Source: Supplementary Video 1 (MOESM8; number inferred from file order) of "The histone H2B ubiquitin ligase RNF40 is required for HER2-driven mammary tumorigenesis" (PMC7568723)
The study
The authors ask what RNF40, part of the RNF20/RNF40 enzyme complex that adds single ubiquitins to histone H2B, does in HER2-positive breast cancer. They use patient samples, a mouse mammary tumour model and human cell lines in which RNF40 is knocked down with siRNA.

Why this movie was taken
It is the control condition for time-lapse comparison with RNF40-knockdown cells. Human HER2-positive breast cancer cells (HCC1954) transfected with control siRNA are filmed in culture. Single panel, greyscale transmitted-light images with no fluorescent marker, probably from the IncuCyte live-cell system (the instrument is not named for this file). The printed clock runs from day 0, 0:00 to day 7, 20:00 (about 188 h); many video frames are repeats. Scale bar 300 µm; printed field 1.70 x 1.27 mm.

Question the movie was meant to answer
How do the number, coverage, shape, movement and survival of control-transfected cells change, if at all, over the recording, as a baseline for the knockdown?

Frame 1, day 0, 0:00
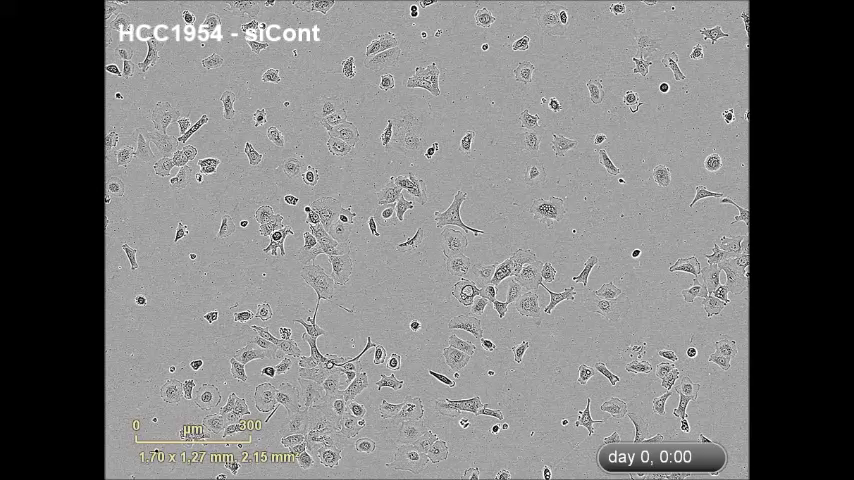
These are HCC1954 cells, a human breast cancer line of epithelial origin that carries extra copies of HER2. In such cells, crowded HER2 receptors signal with little need for ligand, mainly through the PI3K-AKT and MAPK pathways, and so sustain growth, survival and motility. HCC1954 also carries a mutation in PIK3CA, the gene for the PI3K catalytic subunit (PMC10353540), so its PI3K signalling probably does not depend on HER2 alone. RNF40, working with RNF20, adds a single ubiquitin to histone H2B, a mark generally linked to transcription through active genes. The control siRNA should leave RNF40 in place, so this culture shows how far the cells expand, move and survive when that machinery is intact.

At the start the population is sparse but attached. Cells cover perhaps a fifth of the surface, many of them alone and others in small islands with touching borders, so most have free substrate to spread or migrate into. Their shapes are mixed: broad, thin cells with a visible nucleus and ruffled margin have spread well, while spindle-shaped and branched cells, some drawn out into long processes, are probably pulling on the substrate or migrating. Scattered compact, refractile round cells could be in mitosis, still spreading after plating, or dying, and a single unlabelled frame cannot separate these. Division and movement can only be judged from later frames.

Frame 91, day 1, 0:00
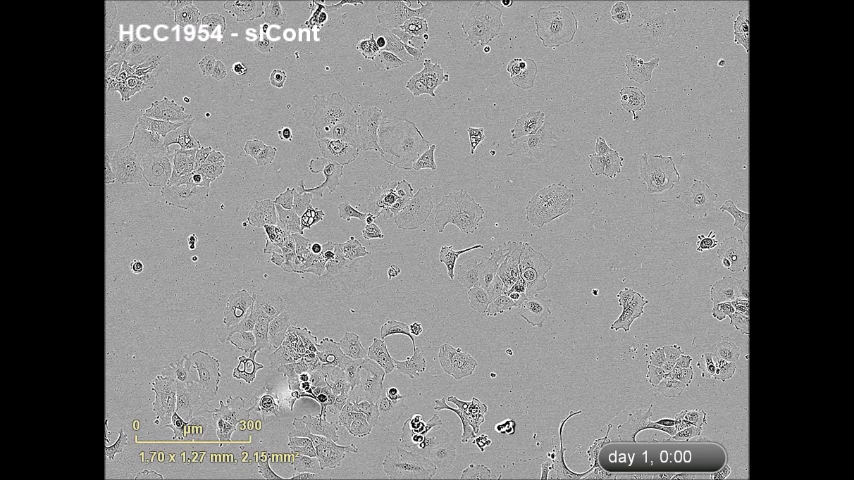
Over this first day the cells mostly spread and gather rather than clearly multiply. Many compact or spindle-shaped cells have become broad and thin with ruffled edges, probably as Rac-driven actin pushes the margin outward and new integrin adhesions hold it. Neighbours now share long borders in larger islands, which suggests cell-cell adhesion, while fewer lone cells remain and bare substrate persists between groups. The long strand that tied one spread cell to the lower island thinned by 4 h and was gone by 8 h, so some processes seen earlier were transient tethers.

Dark round cells become conspicuous from about 8 h. Some paired ones may be dividing, but the clumped, fragmented bodies later sitting on islands look more like dying cells, so losses may be offsetting divisions. One cell's vacuole swelled until 20 h and was gone by day 1; macropinocytosis or a digested engulfed cell could explain it, but neither is shown.

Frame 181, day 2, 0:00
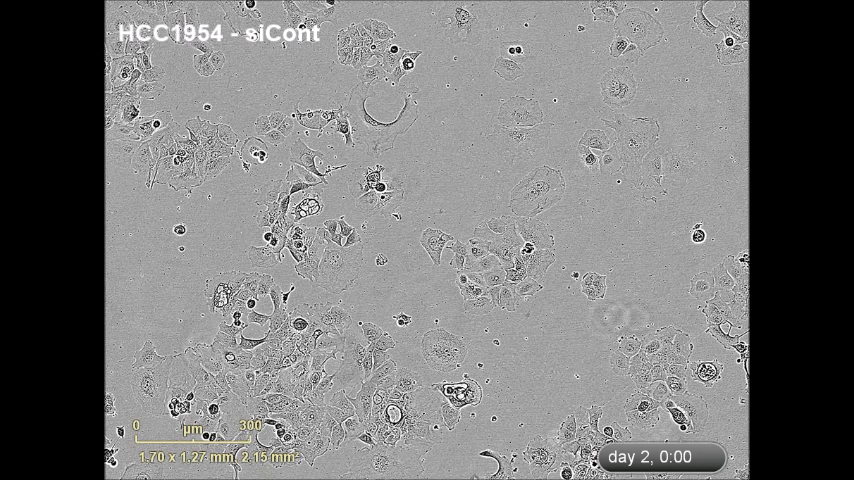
Net growth is now visible: divisions appear to outpace losses, and coverage rises to perhaps a third of the surface. Toward the right side, the lower cell of a touching pair shows a straight border through its middle by 2 h and lies as two separate flat cells by 6 to 8 h; one of these rounds up dark at 12 h and has respread by 14 h. Nearby, a crescent-shaped cell contracts into dark round bodies at 12 h, then is replaced by two flat cells divided by a straight line at 16 to 18 h, as expected if it rounded for mitosis and its daughters respread. Such daughters stay attached, so islands now contain many small, tightly packed cells, and the lower islands have merged into a broad sheet. HER2-driven PI3K and MAPK signalling, helped by this line's PIK3CA mutation, probably sustains this cycling.

Growth is uneven. The large isolated cell between the groups stayed flat and undivided, perhaps because it is polyploid or arrested. Not every dark round body is a mitosis: one sits on an isolated flat cell from 6 to 20 h, much longer than mitosis usually lasts, before a small flat cluster occupies the spot. Dark clumps persist on islands, so some death probably continues, and several cells hold large vacuoles, one cluster throughout the day, which suggests slow turnover rather than immediate death.

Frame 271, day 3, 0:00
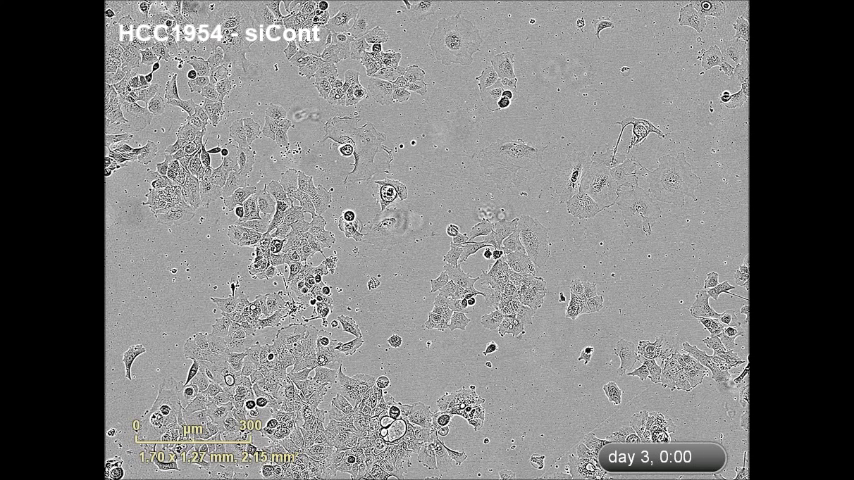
The population still expands, but through heavy turnover, with divisions only modestly outrunning losses. Smaller cells pack the islands on the left, which now form a nearly continuous band, and coverage has edged up. A small isolated cluster to the right of the central island, already several cells at 2 to 8 h, drew in and held dark, rounded cells between 10 and 18 h, then lay flat again by 20 to 24 h. Because its cell number does not clearly rise, collective contraction and respreading explains this as well as mitosis does.

Other cells are being lost. Clumped dark bodies and fine debris collect along the left-hand islands, more like apoptotic fragments than mitotic pairs. The large flat cell between the groups, which I suggested was arrested, shrank to a spindle at 14 h and was gone by 16 h with no daughters in its place, so it probably detached or died. A second flat cell parted from the central island by 12 h, contracted into a dark teardrop at 20 h and was gone by 22 h. The vacuole cluster on the left also vanished between 12 and 14 h, and a smaller vacuolated cell nearby rounded up at 16 to 18 h and was lost by 20 h, which limits my slow-turnover idea, although the lower vacuole persists beside new compartments. The central island repeatedly changes outline, so its adhesions probably allow neighbours to rearrange.

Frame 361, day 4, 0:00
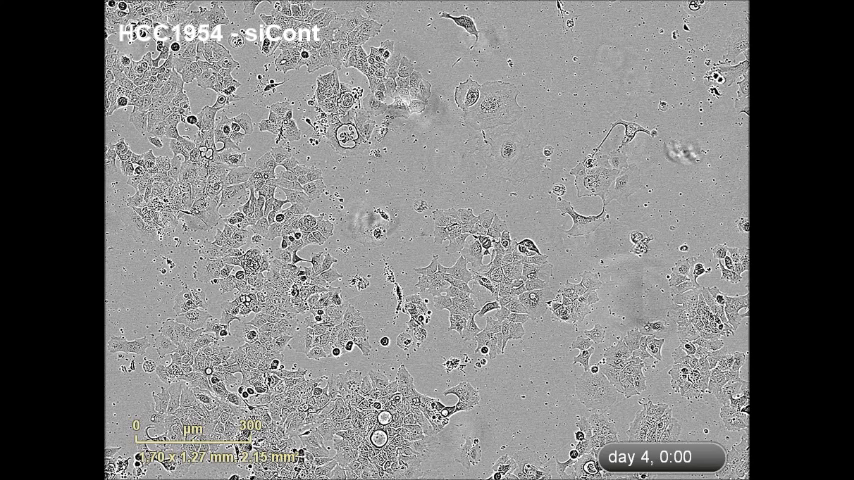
The sheets pull apart and then reseal while the population expands faster than on any earlier day, with coverage rising from about 40% to roughly half the surface. By 8 h smooth, concave-edged gaps have opened in the left-hand band and the central island has loosened into a ring, its rim cells drawn into thin arcs. By 16 to 18 h cells have largely respread across the gaps. This suggests actomyosin tension briefly exceeded local adhesion, then lamellipodia and cell-cell contacts restored the sheet; rounding or lost cells could have helped open gaps.

Growth shows in the left-hand band and in the right-hand islands, which are larger and denser by day 4, though cells migrating in may contribute. Turnover continues: the isolated vacuolated cell between the groups rounds by 8 h and is replaced by loose clumps between 18 and 24 h, probably death. Several large flat cells on the right also disappear without obvious daughters. In the lower sheet the vacuole pair persists and separates, so vacuolation alone does not predict loss. The branched cell keeps its long tether all day, so not all such processes are short-lived.

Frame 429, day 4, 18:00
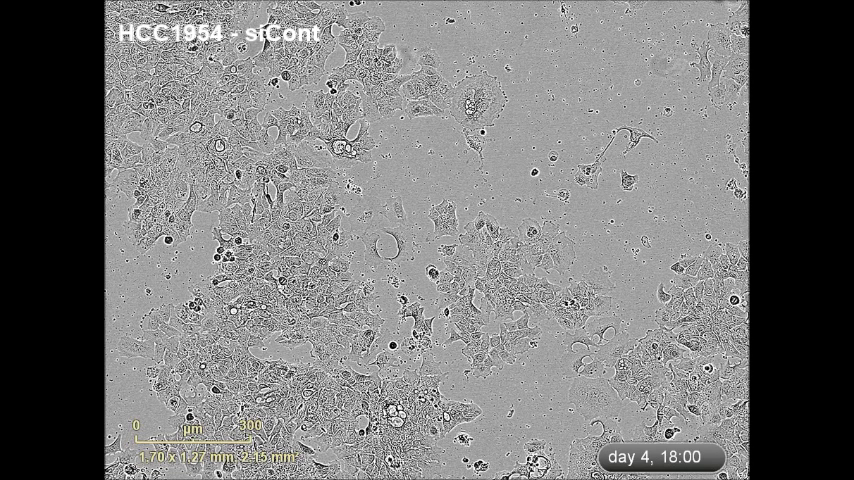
The population keeps expanding markedly, to perhaps 55 to 60% of the surface, with divisions now clearly outrunning losses. The left-hand band is packed with small cells, the central island has joined the cluster beside it, and the right-hand islands have fused into a sheet. Migration and spreading probably add to this coverage.

Cohesion is still dynamic: a smooth gap in the lower-left sheet opens by 6 h and largely closes by 14 h. Meanwhile, a seam that had sealed by 8 to 10 h reopens as a cleft by 14 h, lined with dark round cells. Most of these are no longer there by 18 h; mitotic cells respreading or dying cells detaching would both fit, and retraction during rounding could have opened the cleft.

The vacuole pair meets by 2 h, enlarges, then becomes several smaller compartments by 18 h, suggesting membrane remodelling. Near the upper sheet, two flat neighbours stay side by side until 8 h; the larger becomes granular, rounds into a dark body against the other at 10 h, and by 14 h one broad cell with vacuoles occupies the spot. Engulfment, fusion, failed division or loss of one could explain this.

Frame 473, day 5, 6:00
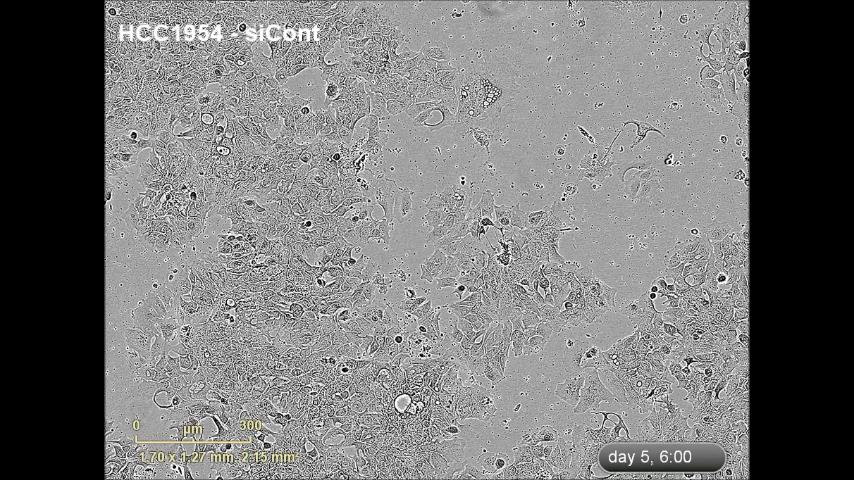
The left-hand sheet closes its gaps faster than it opens new ones, and coverage rises to perhaps 65%. The cleft above the lower sheet narrows by 20:00, holds only a small opening with dark bodies at 22:00, and is filled by day 5, 0:00. Closure this fast suggests that edge cells crawled in and respread, with divisions supplying extra cells. Small holes that open higher in the sheet by 2:00 have shrunk by 6:00, while a notch in the upper sheet is still open, so tension and adhesion still trade places.

At the island's edge, thin cytoplasm surrounding bare substrate breaks open into a crescent by 22:00, then a slender cell by 0:00. A tension-driven hole through one cell, or between two, could explain this.

Vacuolated cells meet different fates. At the upper sheet's edge, a large vacuolated cell beside a smooth hole is replaced at 22:00 by a granular clump that persists as debris, so it probably died. In the lower sheet, the several vacuole compartments become one dominant vacuole, probably by fusion, so this remodelling is reversible. The large granular cell beside the upper island contracts, then respreads with many vacuoles. Dark bodies and debris persist, so turnover continues.

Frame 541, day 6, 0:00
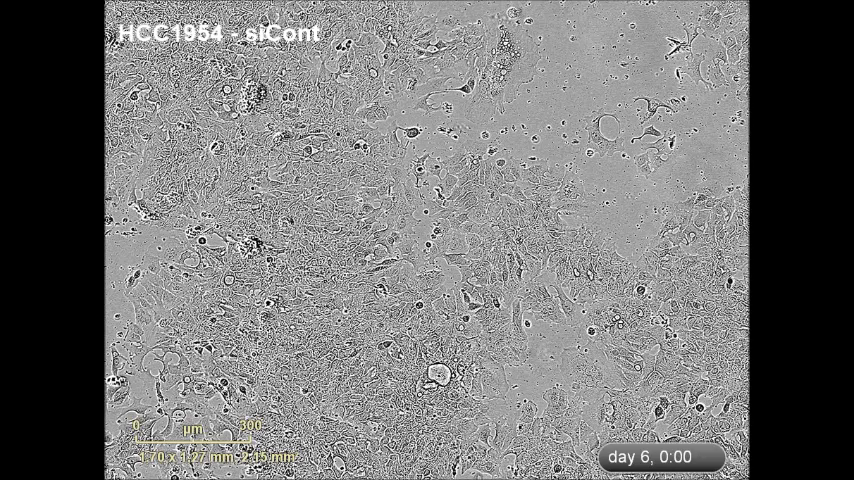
The separate islands are becoming one nearly continuous sheet, with coverage now perhaps three-quarters to 80%; the largest open area lies toward the upper right. Broad, flat cells bridge the channel between the left-hand sheet and central island, which also joins the right-hand sheet. Edge cells probably crawl and spread into these gaps while divisions supply more cells. The large notch in the upper sheet is nearly filled by 14:00, whereas a smooth-edged gap between the central and right-hand groups persists, so sealing is uneven.

Dark round cells cluster in the lower sheet from 12:00 to 20:00; mitosis, death or both could explain them. Coarse clumps seen on the sheet by day 6 look more like dead-cell debris, so turnover continues.

The dominant vacuole persists; its final displacement matches a shift of the whole field, not migration. At the foot of the branched cell's tether, the partner cell develops a small bare opening by 14:00 that widens steadily while the tether stays attached. The tether is still there at 22:00 but gone by day 6, when the partner cell forms a thin ring around a large patch of bare substrate. Growth of the hole before the tether is lost fits opening under tension.

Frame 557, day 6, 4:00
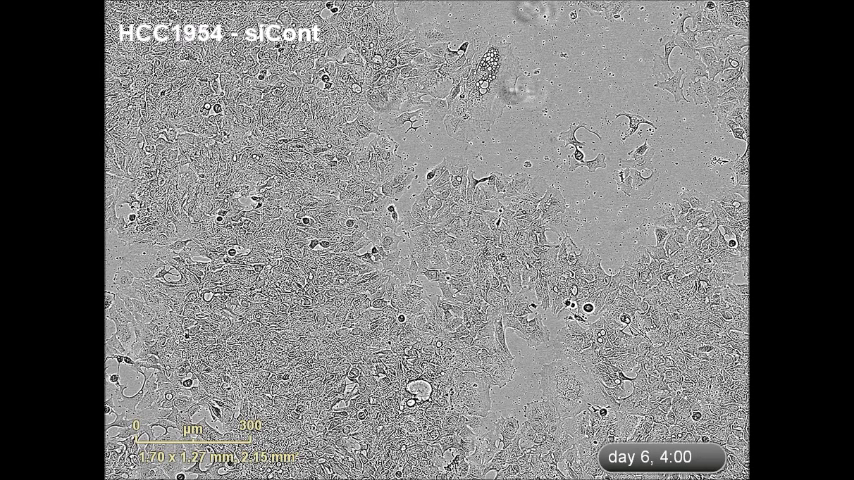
The sheet holds its coverage at about three-quarters while shedding its dead material. The two coarsest clumps on the left-hand sheet are gone by 2:00, and most remaining clumps and much loose debris by 4:00, while cells beneath stay attached. This supports the reading of loosely held dead-cell remains. Such abrupt, widespread loss, with further whole-field shifts, may reflect a medium change or plate handling, so it does not show that death has stopped.

By 4:00, smooth dark round cells are scattered through the left-hand sheet, some beside small gaps, as expected if they detach partly for mitosis; early death remains possible. A touching round pair at 2:00 leaves one round cell by 4:00, so division is unproven.

The ring-shaped cell stays closed at 2:00, then becomes an open arc, probably because its thin rim ruptured under tension. The granular cell's vacuoles become coarser, suggesting fusion, while the dominant vacuole becomes indented.

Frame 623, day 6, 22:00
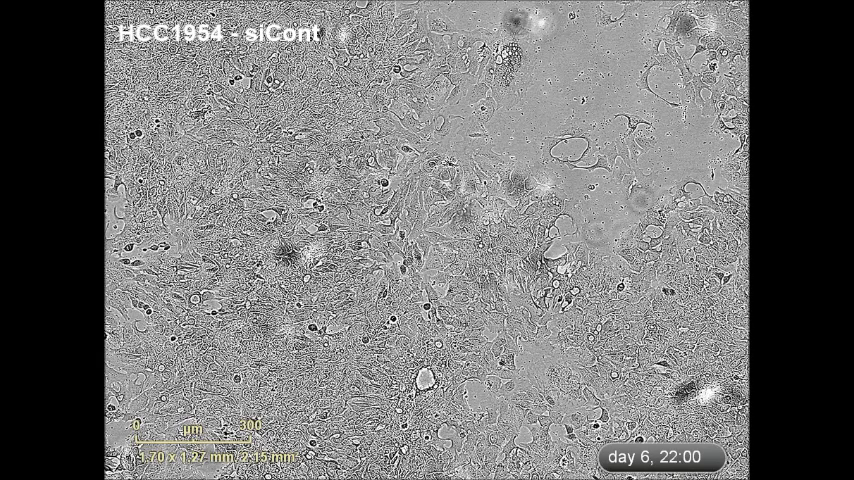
The sheet is now closing its last internal channels, and coverage rises to perhaps 85%. Cells fill the inlet between the upper sheet and the central group, while broad, thin cells narrow the gap between the central and right-hand groups, probably by lamellipodial spreading. The upper-right area stays largely open, so expansion there is slower.

Sealing still competes with tension. A round hole opens in the lower part of the central-right gap by 16:00, with dark round cells at its edge, and is smaller by 22:00. Another smooth-edged hole appears at the central group's margin by 22:00, beside drawn-out cells, as local contraction would produce. On the far side of the open area, an edge cell of the right-hand sheet draws out into a long arc that almost encloses bare substrate by 20:00 to 22:00.

The arc-shaped cell does not simply reclose: by 10:00 a flat cell and a crescent-shaped neighbour lie where it was, and a new ring opens there by 18:00 and widens to 22:00. Rings therefore recur at this spot, though perhaps between two cells rather than through the same one. The granular cell stays elongated until about 20:00, then becomes compact. A coarse clump appears at 12:00 and disappears by 16:00, and shifting out-of-focus bodies are probably detached cells or debris, so death continues alongside growth.

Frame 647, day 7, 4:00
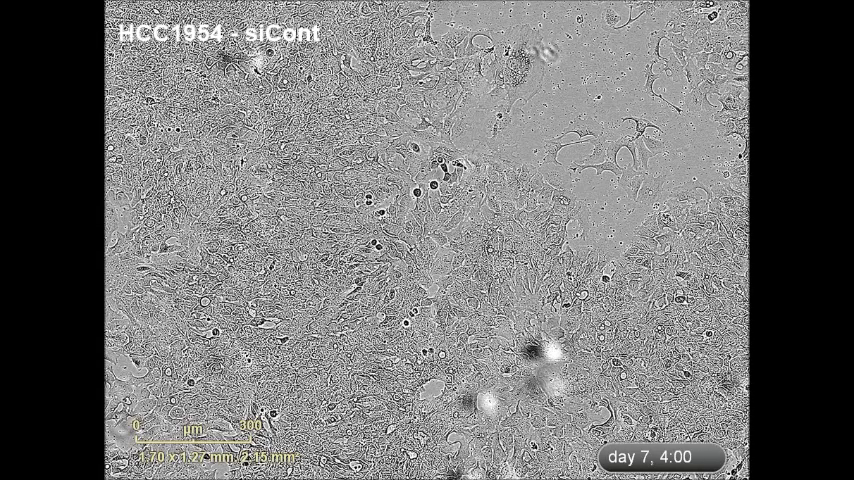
The sheet is close to confluent, at roughly 85%, and now mostly consolidates: cells fill much of the remaining thin strip between the central and right-hand groups, probably by spreading and by divisions supplying neighbours. Floating out-of-focus bodies hide part of that seam at 4:00.

On both sides of the open area, bare patches enclosed by thin cytoplasm lose their outer rims between 0:00 and 2:00, one at the central group's margin, where a shallower, smoother inlet remains by 4:00, and one at the right-hand sheet's edge, where a long free process is left. Rim rupture or retraction would explain both, with filling from behind at the first. The ring within the open area is still closed at 0:00 but an open arc by 4:00, so rings here keep forming and opening.

The dominant vacuole keeps its bright rim through 0:00, then a flat, pale patch occupies its place from 2:00, suggesting it collapsed or its cell was lost. The compact granular cell respreads a broad, thin margin. Coarse clumps appear at 2:00 and largely clear by 4:00, while dark round cells, some paired, gather near the upper junction; both division and death remain possible.

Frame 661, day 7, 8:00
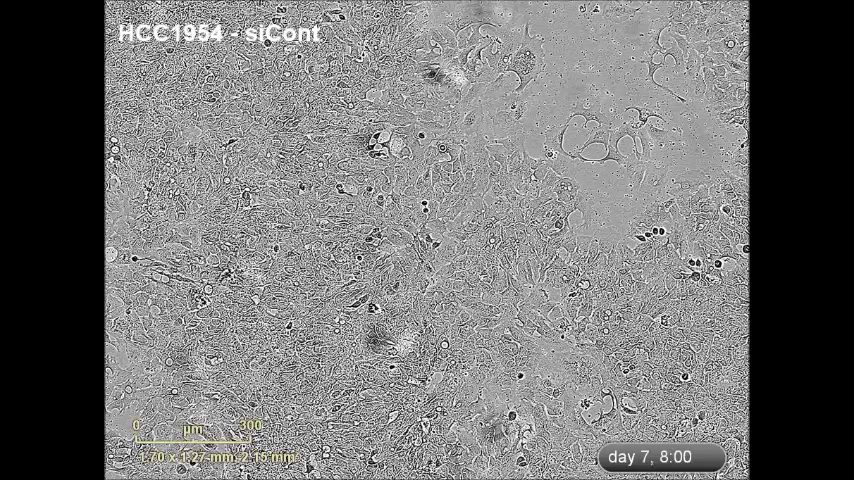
The sheet is now healing small internal gaps more than it advances, with coverage still near 85%. The flat patch where the dominant vacuole sat becomes a smaller, smooth oval by 6:00 and is almost filled by 8:00, which favours a bare hole left by collapse or cell loss. Its neighbours probably crawl inward, perhaps helped by a contractile actin ring. A small opening in the central-right seam also closes by 8:00.

In the open area, arc-shaped cells join or extend into rings around bare substrate by 6:00 and remain so at 8:00, so thin cell bodies can both rupture and reseal. The granular cell draws in its margin again and its vacuoles look coarser.

Most dark round cells near the upper junction are gone by 6:00, by respreading or detaching. By 8:00 others sit in rows and pairs at the right-hand sheet's edge, and a vacuolated clump lies on the upper sheet; division and death both remain possible.

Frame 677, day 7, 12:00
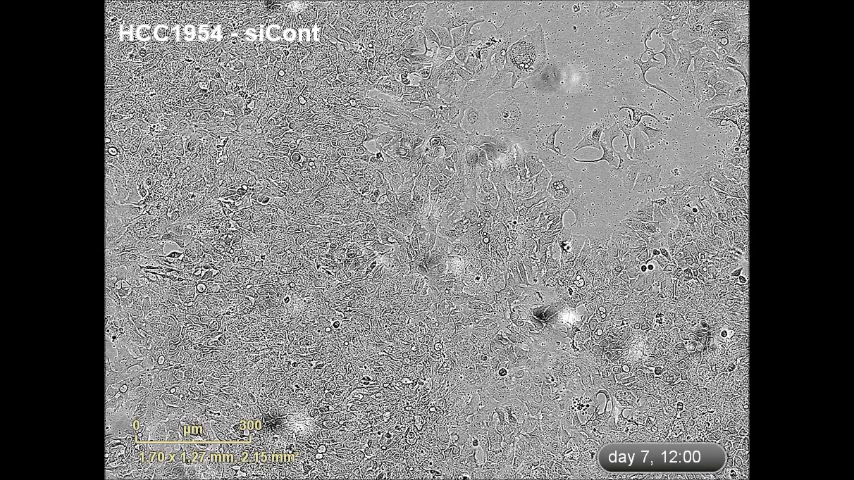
The sheet keeps repairing small losses while coverage stays near 85%. The vacuolated clump on the upper sheet is gone by 10:00, leaving a bare hole that neighbours have narrowed by 12:00. This suggests that a dying cell or cluster detached and that its neighbours then crawled or contracted inward.

At the right-hand edge, the row of dark round cells gives way to a looser group around small gaps at 10:00. By 12:00 flat cells fill much of that area and a round pair remains nearby, which fits mitotic rounding and respreading, although some cells may have detached.

In the open area, the largest ring is losing its upper rim by 10:00 and is split into separate cells or fragments by 12:00, so thin bridges still fail under tension. A broad, flat cell with a visible nucleus now spreads at the sheet margin, and the granular cell extends a thin margin again. Shifting out-of-focus bodies suggest that shedding continues alongside repair.

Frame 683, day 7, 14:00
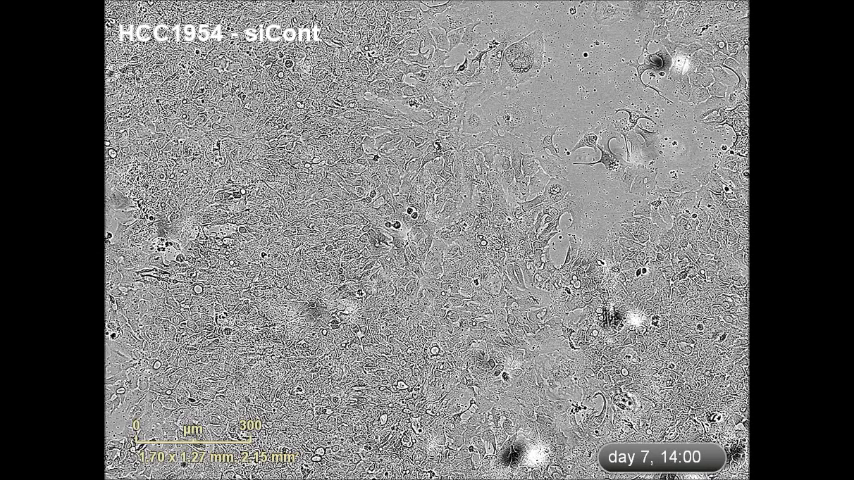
The sheet is still swapping cell loss for repair, with coverage holding near 85%. At the margin of the open area, a dark, contracted clump at 12:00 gives way by 14:00 to a smooth oval hole beside the older small one. A cell there probably died or rounded and detached, and tension in its neighbours then rounded the gap; small fragments left inside favour death, but retraction of a living cell would also fit.

The round pair in the right-hand sheet is still there after two hours, now closer together and less evenly round. That weakens the idea of a mitotic pair about to respread, though slow daughters remain possible. New dark round cells, some paired, appear near the central seam, and their fate is open.

On the left-hand sheet, a clump of small bodies now sits where a small gap lay, so dead material may be collecting there. The granular cell keeps its broad, thin margin, and the open-area cells keep their drawn-out arcs without re-forming the large ring.

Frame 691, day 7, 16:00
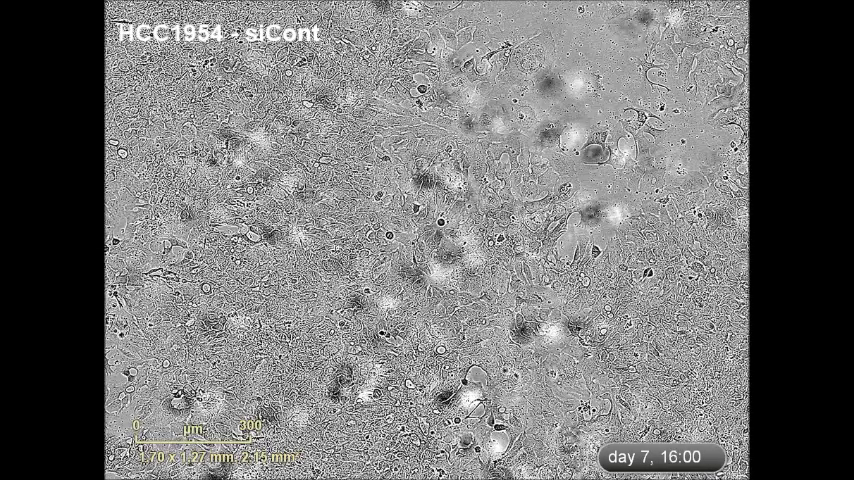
The sheet appears to shed material abruptly while coverage changes little. Out-of-focus bodies, probably detached cells or debris, become nearly twice as numerous over the whole field within two hours. Plate handling or a medium change may have lifted material already loose, so this need not mean a burst of death, but nothing in the frames shows the cause; the field shifts no more here than in many quieter intervals. The left-hand clump is gone, leaving a small gap, which supports loosely held dead remains.

Tension still reshapes thin areas. The larger oval hole at the margin now opens onto bare substrate, and a compact dark cell sits near its lost outer rim, probably because the bridge ruptured and retracted. In the open area, one arc-shaped cell looks closed into a ring, but an out-of-focus dark body overlies it, so closure is uncertain. Smooth holes also open near the lower seam, where dark cells had gathered, so some probably detached or contracted.

The right-hand round pair is now one compact dark body, further weakening the mitotic reading and favouring death, though overlapping cells remain possible.

